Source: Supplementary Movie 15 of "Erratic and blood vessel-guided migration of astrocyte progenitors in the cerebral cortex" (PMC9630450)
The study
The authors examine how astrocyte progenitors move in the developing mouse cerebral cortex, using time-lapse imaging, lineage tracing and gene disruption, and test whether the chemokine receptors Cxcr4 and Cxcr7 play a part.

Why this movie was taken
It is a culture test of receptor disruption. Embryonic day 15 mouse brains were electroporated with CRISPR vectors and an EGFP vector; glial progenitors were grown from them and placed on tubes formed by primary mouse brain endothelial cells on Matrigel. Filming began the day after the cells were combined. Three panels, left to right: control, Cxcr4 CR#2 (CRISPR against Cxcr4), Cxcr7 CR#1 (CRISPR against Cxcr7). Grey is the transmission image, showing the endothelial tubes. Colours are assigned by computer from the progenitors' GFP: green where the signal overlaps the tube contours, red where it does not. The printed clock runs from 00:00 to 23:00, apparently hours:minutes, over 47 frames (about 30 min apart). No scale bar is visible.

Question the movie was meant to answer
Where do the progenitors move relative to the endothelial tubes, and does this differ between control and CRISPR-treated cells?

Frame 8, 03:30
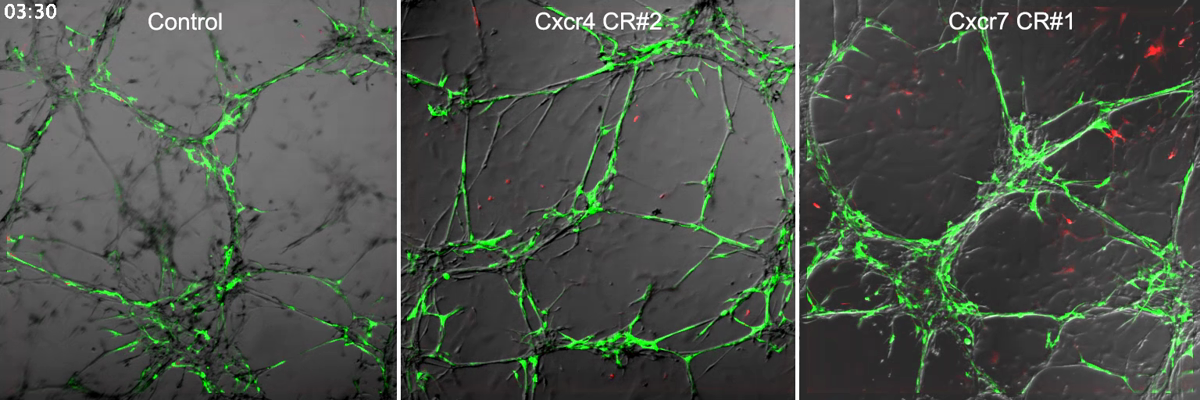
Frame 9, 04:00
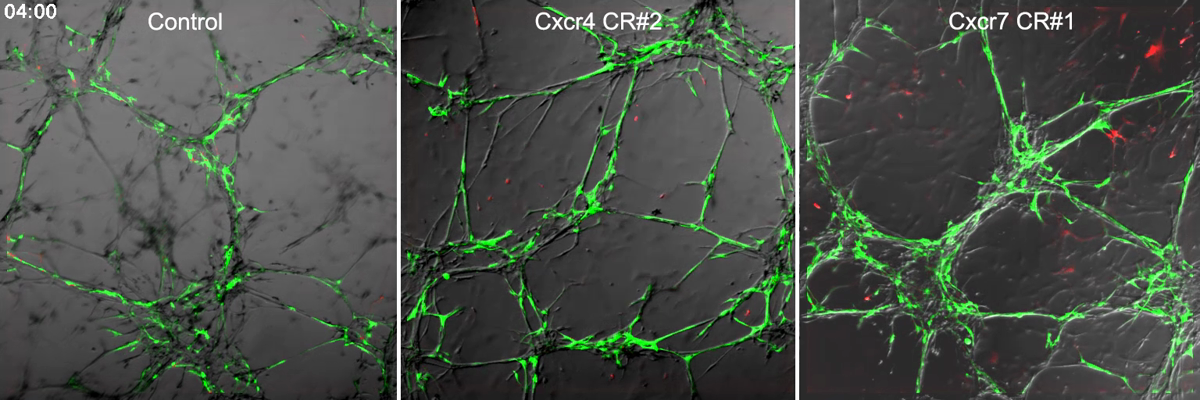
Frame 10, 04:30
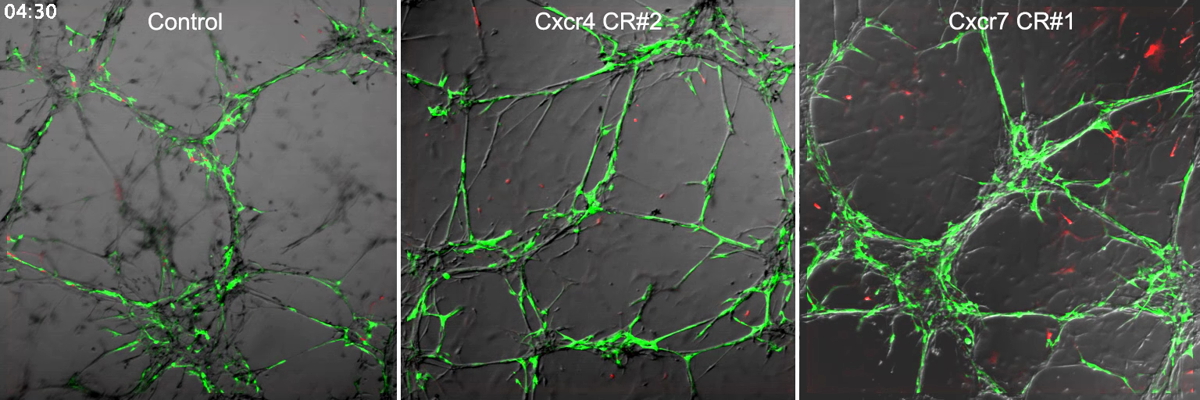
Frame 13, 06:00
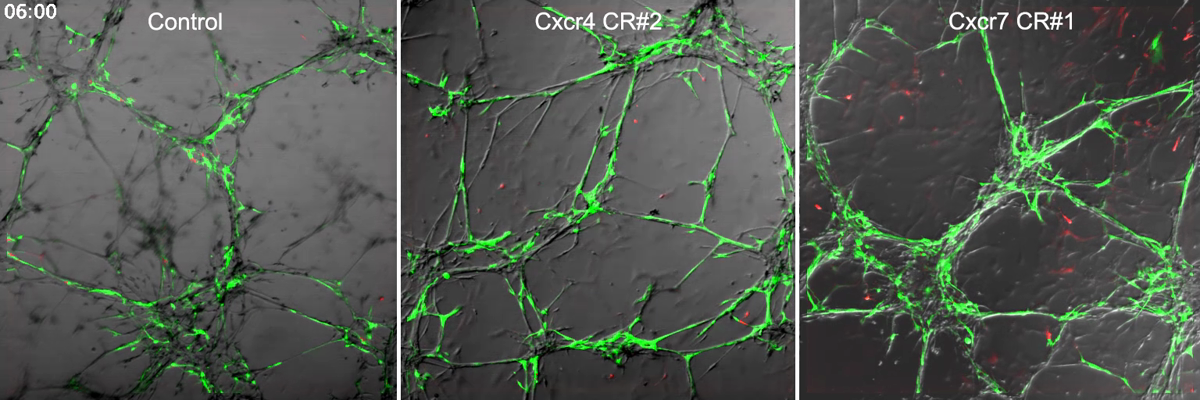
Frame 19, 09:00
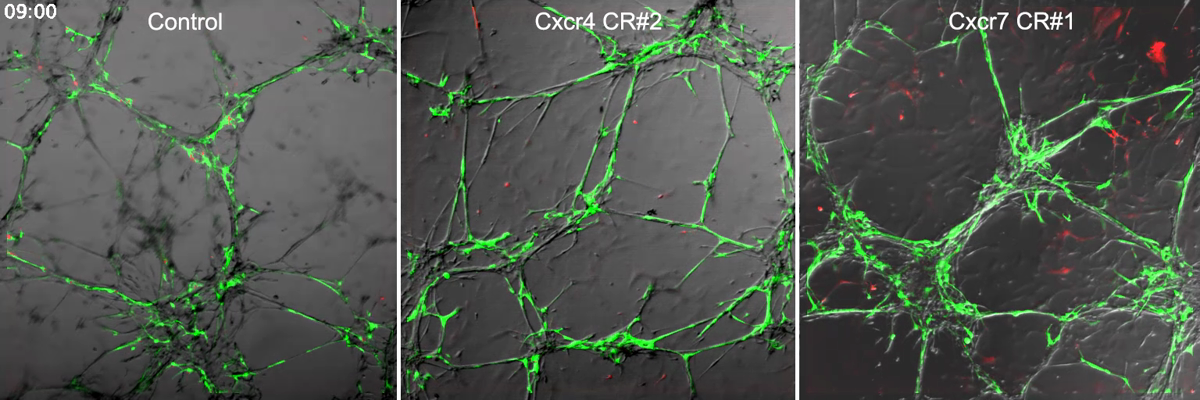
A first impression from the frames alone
One spot repeatedly releases or brightens cells that enter the same gap. Seen: small rounded or bright bodies appear at this spot at about 02:30, 07:00 and 12:00. A long profile splits there and a spindle crawls away by 14:00. A second spindle appears beside the same spot at 21:30 and persists. Inference: entry into the gap may come from a local site, such as a dividing progenitor, a crowded tip or a local cue, and not from uniform loosening along all tubes. If so, a few events at one place could make much of the apparent receptor effect.

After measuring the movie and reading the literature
A lingering glial cell, not a release site
A spot that seemed to light up three times and release cells into a gap was occupied throughout by a dim cell or pair of cells; all three brightenings coincide with the movie's computer-assigned colour flipping from dim green to brighter red, though two bodies did later leave along the same short path.

What could not be tested comes first: this movie has no nuclear or mitosis marker, no raw GFP, one field per condition and 30-min frames, and no other movie opened uses the tube culture. Division, a local cue and clustering of exit points therefore remain untested.

In the Cxcr7-targeted culture, one spot beside a sideways-reaching cell seemed to light up three times and send cells into a gap. It is better read as a place where a dim cell, or a pair, was sitting. A body is detected there in 27 of 27 frames before it splits, and one piece stays until about 21:00-21:30. All three brightenings fall on frames where the overlay switched from green to red. Colour here records computed overlap with tube outlines, and red is drawn brighter (median 1.76-fold, 56 flips). In a matched test against 66 flips of other dim bodies, the five flips around those times lie at percentiles 68-91 for mean and 61-94 for peak signal. The first two events are on the high side, and an earlier test put one flip at percentile 98, so a modest real change is not excluded.

Some events are real. At 07:00 the body is round and bright in transmission, more than equally bright red spindles; a second profile then lies above it and fades upward, away from the gap. At 12:30-13:30 the body splits; the lower part enters the gap and joins a body already there for about 6 h. At about 21:00-21:30 the remaining body leaves along the same line. So two departures from one spot are seen. Division and overlapping cells separating are about equally likely.

The larger suggestion, that a few events at one place make much of the receptor effect, is not supported. The neighbourhood holds 2.0% of this panel's red pixels and 3.9% of newly occupied gap area among 81 patches. It is denser than average, but only at percentile 87. The published comparison uses 77 fields and cells traced for 10 h.

The source paper is the nearest known work: it already reports off-tube cells, division during migration (Fig. 1a) and detachment from vessels (Fig. 3d). What is left is a caution for reading this movie: brightness should not be compared between red and green, or between panels whose gain differs (1.00 control, 1.47 Cxcr4, 1.76 Cxcr7). Whether this touched the authors' tracking is unknown.

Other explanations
A. Dividing progenitor. For: rounding at 07:00 with a second profile next frame; split at 12:30-13:30 with roughly conserved signal (4211 of 4756). The paper shows division during erratic migration in slices (Fig. 1a). Against: two divisions of one lineage about 6 h apart would be fast; the 07:00 product goes up the strand, not into the gap; no nuclear marker. At least one division 45%; two of one lineage under 10%.
B. Two or more cells overlapping, then separating: fits the split and the strand-borne second profile. About 50%.
C. Local exit cue. For: 2 departures on one path, local density above average. Against: percentile 87 only, 81 scattered patches, 2-4% of signal. About 5%. The patch map shows destinations, not origins, so the proper test was not run.
D. Unrelated cells passing through: contradicted by continuous occupancy, but true of the distal part of the first spindle, present about 6 h earlier. About 5% as the whole account.
E. Path reuse along a strand, fold or trail: about 50% as a contributing factor; n=2 cannot test it.

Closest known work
PMC9630450 (source; opened): nearest. Same cells and assay; reports off-tube cells, division during migration and detachment from vessels. Left over: one site followed frame by frame, and the note that overlay brightness changes with assigned colour; neither is a new biological result.
PMC5602046 (opened in passages): glioma cells move along vessels in brain slices as strands, with occasional detached single cells; tumour cells, no repeated site.
PMC10431708 (opened in passages): migrating fibroblasts leave tracks that guide cancer cells; precedent for path reuse, but with a demonstrated deposit, which is untested here.
PMC10069068 (abstract only): states that oligodendrocyte precursors migrate along vessels, then detach; another lineage.

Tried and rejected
Drift: at most 1.2 px in the frames tested. Repeated frames: none in the Cxcr7 panel (differences 3.3-5.3). Colour bleed as sole cause of the bright 07:00 body: rejected. First candidate location (1067,222): times and sideways-cell tip match (1127,174) better. Early flip tests were incomplete: the triplet test gave 6 cases and missed the spot; the blob tests missed 14-15 and 15-16; the fixed-disc test covers all and replaces them. The new-area map mixes arrivals, brightening and process growth, so it shows spread, not entry counts; the three panels differ in display gain, so its counts (81, 24, 38) are not a genotype comparison.

